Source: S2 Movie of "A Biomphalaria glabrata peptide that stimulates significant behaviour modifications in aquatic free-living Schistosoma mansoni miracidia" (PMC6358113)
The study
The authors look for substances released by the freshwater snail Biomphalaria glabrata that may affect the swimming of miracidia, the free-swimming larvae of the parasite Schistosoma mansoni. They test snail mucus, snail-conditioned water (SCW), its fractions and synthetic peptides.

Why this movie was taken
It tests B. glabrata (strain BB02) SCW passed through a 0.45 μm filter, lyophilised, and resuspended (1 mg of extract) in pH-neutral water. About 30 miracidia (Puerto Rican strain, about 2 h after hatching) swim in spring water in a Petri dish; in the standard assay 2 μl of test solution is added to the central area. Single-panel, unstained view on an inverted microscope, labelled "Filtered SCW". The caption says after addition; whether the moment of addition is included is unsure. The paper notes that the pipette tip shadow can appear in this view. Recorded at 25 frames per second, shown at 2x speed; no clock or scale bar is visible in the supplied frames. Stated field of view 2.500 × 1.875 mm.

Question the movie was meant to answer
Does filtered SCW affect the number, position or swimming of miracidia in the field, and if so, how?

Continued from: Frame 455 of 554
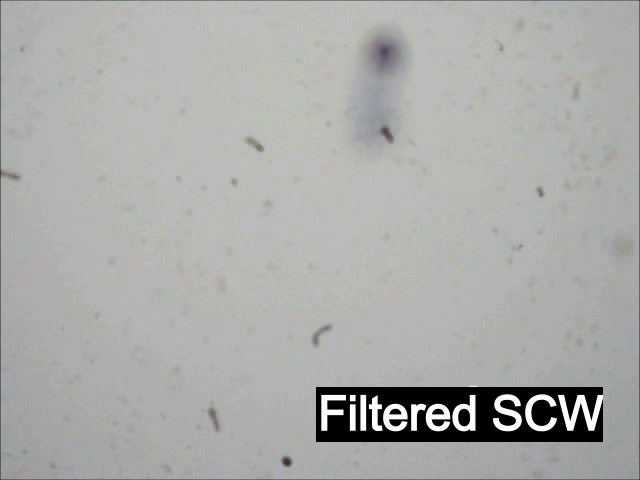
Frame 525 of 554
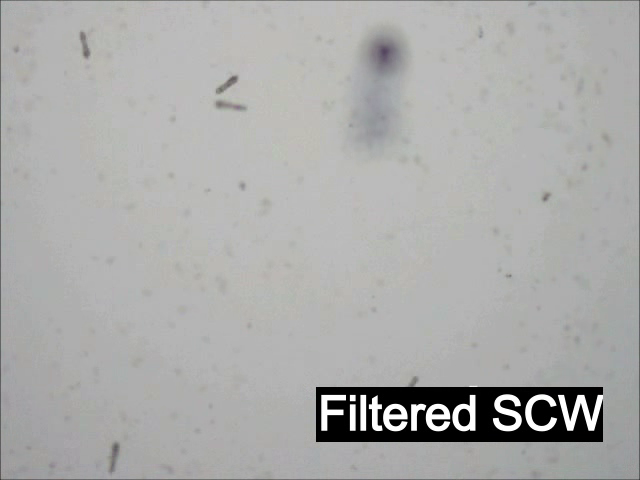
The central field is now at its busiest: six larvae are present on average and eight or nine at the peak, against about one before the probable SCW addition. The dish is almost still here, so a moving view cannot be topping up the count, although the earlier shift could have favoured this region. The rise does not last. By the end of the interval the number has dropped to between two and four.

The larvae are exchanging positions, not settling. They swim at about 2.3 mm/s, well below the 4 mm/s of the baseline cruisers, and commonly swing by some 40° between frames, where baseline larvae held their course within about 10°. Several remain in the field for 2 s or more by wandering and doubling back, three times longer than any fast larva before addition. Pairs meet and separate beside the dark mark and elsewhere, so no single point holds them. One larva near the centre of the field pivots at about 0.35 mm/s for over a second, its broad end swinging round.

Most larvae are extended or only shallowly curved, so tight C and U folds are not needed for turning. Dissolved snail cues probably raise occupancy both by bringing more larvae in and by turning them back, but a water-only addition would be needed to exclude handling.

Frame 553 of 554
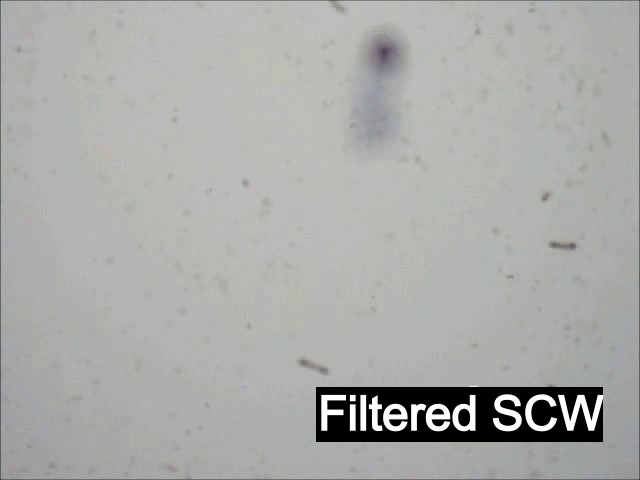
The miracidia are still swimming actively and still turning, but fewer are in view than at the peak. The number falls to two within roughly half a second at the stated playback speed, then recovers to between three and five. That averages nearly four, overlapping the highest baseline moments but still about three times the baseline average, so the rise has shrunk without vanishing. The label or other depths may hide some larvae.

Most bodies are extended or gently bent, with no lasting tight C or U fold. Turning continues without folding: larvae commonly swing by about 40° between frames, and one loops near a margin for almost 2 s, swimming nearly 5 mm at about 3 mm/s yet ending within 0.2 mm of where it began. That is retention by turning at nearly full ciliary drive, in contrast to the slow, curled animal earlier.

Overall, the larvae turn far more after the probable SCW addition, swim more slowly than the baseline cruisers and stay longer, with a higher but fluctuating number in view. Dissolved snail cues probably alter steering while leaving ciliary drive largely intact, but handling, the shifted view and the missing no-SCW control keep the cause open.

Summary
Miracidia cruise by ciliary beating until host cues change their steering. From other work, turning more often keeps them near a snail. Times assume 0.08 s of real time per frame and may not be continuous across frames 225–226.

Before about 17 s (frames 1–213), about one larva was in view on average, with none to four at any moment. Fast larvae crossed nearly straight at about 4 mm/s and stayed less than a second, while one crept and steered at about 0.1 mm/s. The pipette passed at about 17–18 s (frames 215–226). The specks and the creeping larva then vanished together while the mark on the dish stayed put, so the water was probably displaced as SCW went in.

From about 19 s (frame 242), larvae arrived and turned sharply. One looped beside the mark from about 21 s, curled into a C and slowly drifted off, staying within about 1 mm for some 11 s (frames 266–407). At 36–42 s (frames 456–524), after the view shifted by 0.4 mm, six larvae were present on average and up to nine. By 44 s (frame 553) three to five remained, still turning.

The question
The movie answers largely yes, for one trial. Numbers rose from about one larva to three, then six, and ended near four. Swimming changed most: direction changed by about 40 to 60° between frames against about 10° before, typical speed fell from about 4 mm/s to between 1.4 and 2.8 mm/s, and several larvae stayed for 2 s or more, against at most 0.7 s for fast larvae before. Compare the straight crossings in frames 27–49 and 194–200 with the looping larva in frames 266–407 and the loop in frames 524–546. Larvae were retained by turning, not gathered at one point. This movie has no water-only control, and stirring and the shifted view could contribute. In later work with a similar assay, naive snail water lowered speed and raised turning, stay and arrivals relative to water (PMC9589101), although another study found no significant change in speed or tortuosity (PMC6744689). Dissolved snail cues are therefore probable but not proven here.

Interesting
1. Larvae of similar age differed about fortyfold in speed before addition. The creeping larva still steered, so it may have been low on glycogen, damaged or touching a surface. The difference is fairly certain; its cause is not. Track individuals for minutes at known depth, then measure their glycogen and ciliary beat.

2. Larvae were retained in two ways: one curled and spun at about 0.5 mm/s, while another looped with an extended body at about 3 mm/s. Body-wall muscle may hold the curl while uneven ciliary beating steers the wider loop, perhaps at different cue strengths. The two behaviours are clear; the mechanism is a guess. Use high-speed imaging, muscle-relaxing drugs and graded SCW, with water controls.

3. Some larvae changed between elongated, dot-like and blurred forms within fractions of a second. They are probably pitching through depth, so turning may be three-dimensional and two-dimensional counts misleading. I am moderately sure, because contraction could contribute. Test with two-camera tracking or a shallow chamber.

